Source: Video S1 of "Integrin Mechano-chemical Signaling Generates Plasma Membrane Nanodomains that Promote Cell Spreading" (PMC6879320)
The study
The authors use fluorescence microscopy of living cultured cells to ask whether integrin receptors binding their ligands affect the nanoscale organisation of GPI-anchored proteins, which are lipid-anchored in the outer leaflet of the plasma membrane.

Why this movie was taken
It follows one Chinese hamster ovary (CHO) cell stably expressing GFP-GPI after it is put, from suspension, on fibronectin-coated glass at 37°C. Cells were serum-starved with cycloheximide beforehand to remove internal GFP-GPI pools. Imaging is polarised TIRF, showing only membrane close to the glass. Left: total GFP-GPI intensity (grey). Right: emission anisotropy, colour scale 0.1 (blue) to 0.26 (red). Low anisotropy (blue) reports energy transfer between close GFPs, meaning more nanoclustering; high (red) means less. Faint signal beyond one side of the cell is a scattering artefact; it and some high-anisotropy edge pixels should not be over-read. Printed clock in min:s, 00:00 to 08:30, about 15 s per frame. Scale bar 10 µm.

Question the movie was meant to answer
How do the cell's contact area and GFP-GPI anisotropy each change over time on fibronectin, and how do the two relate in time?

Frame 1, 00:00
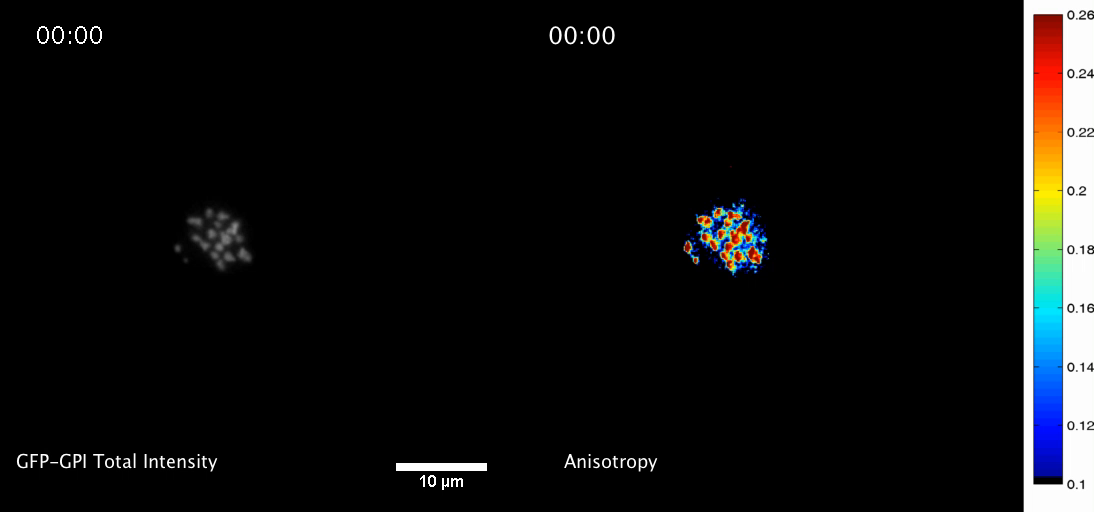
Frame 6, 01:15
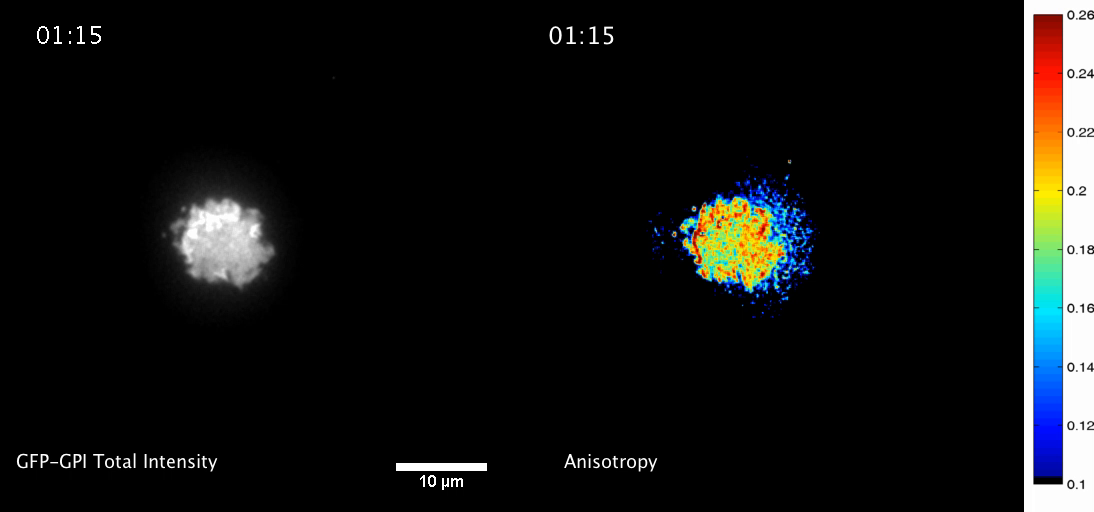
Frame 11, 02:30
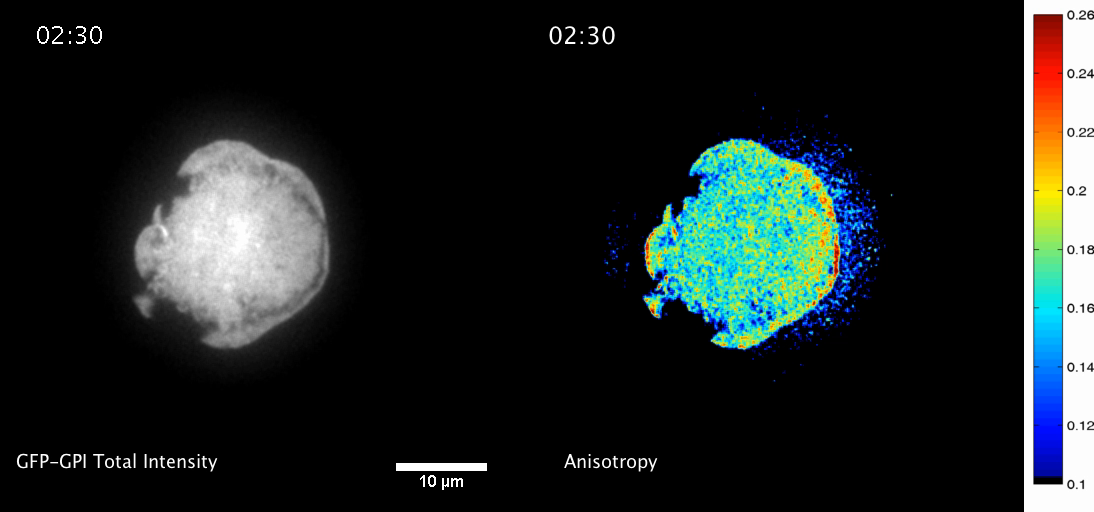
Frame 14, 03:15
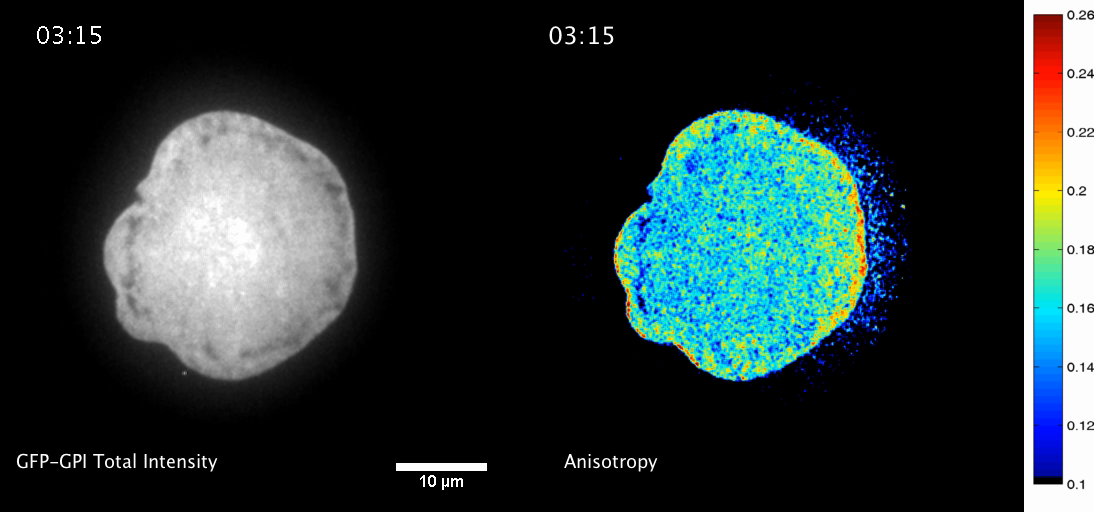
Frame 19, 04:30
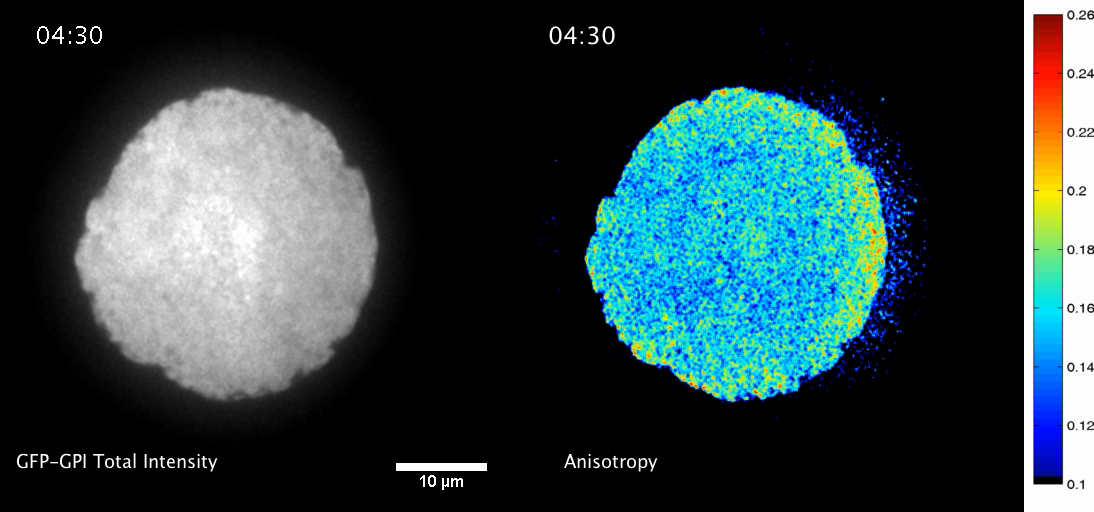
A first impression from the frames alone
The anisotropy fall begins before the spreading burst. The interior falls from about 0.20 to 0.21 towards 0.18 by 01:45, while the contact is still a compact, lobed patch. Broad sheets appear only at 02:00. The order suggests that clustering, or the cortical change producing it, is upstream of or parallel to fast spreading rather than a result of large area. It could be a threshold event that permits the burst, but one cell gives only order. Flattening of microvillus-like contacts could also change anisotropy through membrane tilt in polarised excitation.

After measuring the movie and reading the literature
Membrane protein clustering begins before the spreading burst
In one cell settling on fibronectin, the optical sign of surface proteins packing into tiny clusters was half complete about a minute before the contact reached half its area, an order that the paper publishing this movie already reports.

Two tests this claim needs cannot be run on these files: a non-clustering GFP probe followed through the first two minutes, and prediction of burst time cell by cell. One movie carries anisotropy, so every time order I measured is 1 of 1 cell; 0 of 2 other movies can test it.

The observation itself is there. In a fixed core of the earliest contact, GFP-GPI anisotropy falls from 0.207 at 00:45 to 0.182 at 01:45 and settles at 0.158 with scatter of 0.002. Broad sheets are first clear at 02:00. The fall is half complete at 98 s (noise-resampled range 88-107 s), area at 170-174 s whatever the threshold, and area growth peaks at 165-180 s.

Several measurements go against a strong reading. Area grew 2.6-fold during the 'compact' period. By radius the lead is only about 20-30 s, and on log area it is small, absent or reversed, depending on the starting frame and threshold. The fall thus leads the acceleration of spreading, not its beginning, and a parallel response to one signal fits as well as an upstream role.

The fall is not explained by averaging in new area, by brightness or by clipped pixels. Scattered light contributes perhaps 0.001-0.002, by inference from the halo. Bleaching acts the other way. Flattening of the early puncta could contribute; most of the fall follows after they merge, but the paper's bleaching and inert-lipid controls are at steady state, so geometry remains open.

The interpretation is partly supported: order is seen, cause and threshold are untested. In Video S2, 1 wild-type and 1 rescue cell burst and 1 anchor-remodelling mutant cell does not, which agrees with clustering being needed but carries no anisotropy.

The source paper reports this finding from this experiment. A Results heading says nanoclusters precede the rapid spreading phase, with a stated lead of about 150 s. Fig 2C and Fig S2D plot it for 4 cells, and Fig 3F already shows that Arp2/3 inhibition leaves clustering intact at steady state. My suggestion that new membrane joins at the old contact's level held only at frames 8-10 and failed at frames 12-17, so I withdrew it as a general statement. The result is real but already published.

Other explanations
1. Flattening of microvillus-like contacts changes dipole orientation. For: frames 1-3 are separate puncta that merge by frame 5; polarised TIRF is sensitive to tilt for oriented dyes such as DiI. Against: 0.018 of the 0.025 fall comes after frame 5, when core brightness rises only from 205 to 221 with 0-4% of core pixels clipped. Not excluded, as no time-resolved control exists. Main cause about 20%; contributor to the earliest drop about 45%.
2. Scattered light mixes in. For: the halo, decoded at about 0.12, brightens. Against: halo is 6.4% of core at frame 4 and 7.8% at frame 8, worth about 0.001-0.002 (inference; assumes haze under the cell equals that outside and a linear display). About 5%.
3. Bleaching: excluded as the cause, since it raises anisotropy.
4. Area and clustering advance in parallel from a common signal, or clustering follows contact growth. For: no robust lead on log area; Fig S2D shows log area rising while anisotropy falls, from the start; Methods say clustering on glass correlated with extent of spreading across experiments. Against: Fig S3 reports no correlation with area on glass. Parallel output remains fully open.
5. Order varies between cells: untested; Fig 2C gives mean and SEM aligned on peak growth, not individual onsets.

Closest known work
PMC6879320 (source; opened at passages and figures): same cell type, probe, order and interpretation. It averages 4 cells and states about 150 s from the anisotropy drop to peak expansion; this one cell gives about 70-75 s between half-changes and about 65-80 s from the half-fall to peak area growth, measures that are not defined identically. Nothing substantive is left as new.
PMC3728925 (opened at passages): in MDCK II cells tension drops and excess membrane rises at first adhesion before spreading; different readout, about 10 min scale, no GPI measure in the passages read.
PMC6663088 (opened at passages): membrane topography read by polarised TIRF with DiI; supports the geometric rival only.
PMC6181995 and PMC4751618: abstract openings only; neither opening describes this time order.

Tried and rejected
Withdrawn: 'cohorts converge within one or two frames'. Cohorts born at frames 13-14 and 15-17 stay above old contact for many frames, and a check confirms a 0.006-0.014 gap at frames 12-17.
Panel offset searched from 530 px hit the search limit; repeated over 500-525, giving 511-512. Whole-panel median rejected because the blue halo dominates early frames.
Brightness as driver: rejected by fixed-intensity bins, though within a frame brighter interior often reads higher. Clipping: 0-4% of core pixels in frames 3-9, rising to 23% at frame 14, so later core brightness is a lower bound. Consecutive frames all differ.
Onset of the fall: not fitted, because frames 1-3 are colour-capped and punctate.
Video S2 rescue panel was cropped at x = 1035 to exclude debris and may lose area; only peak rates are used.

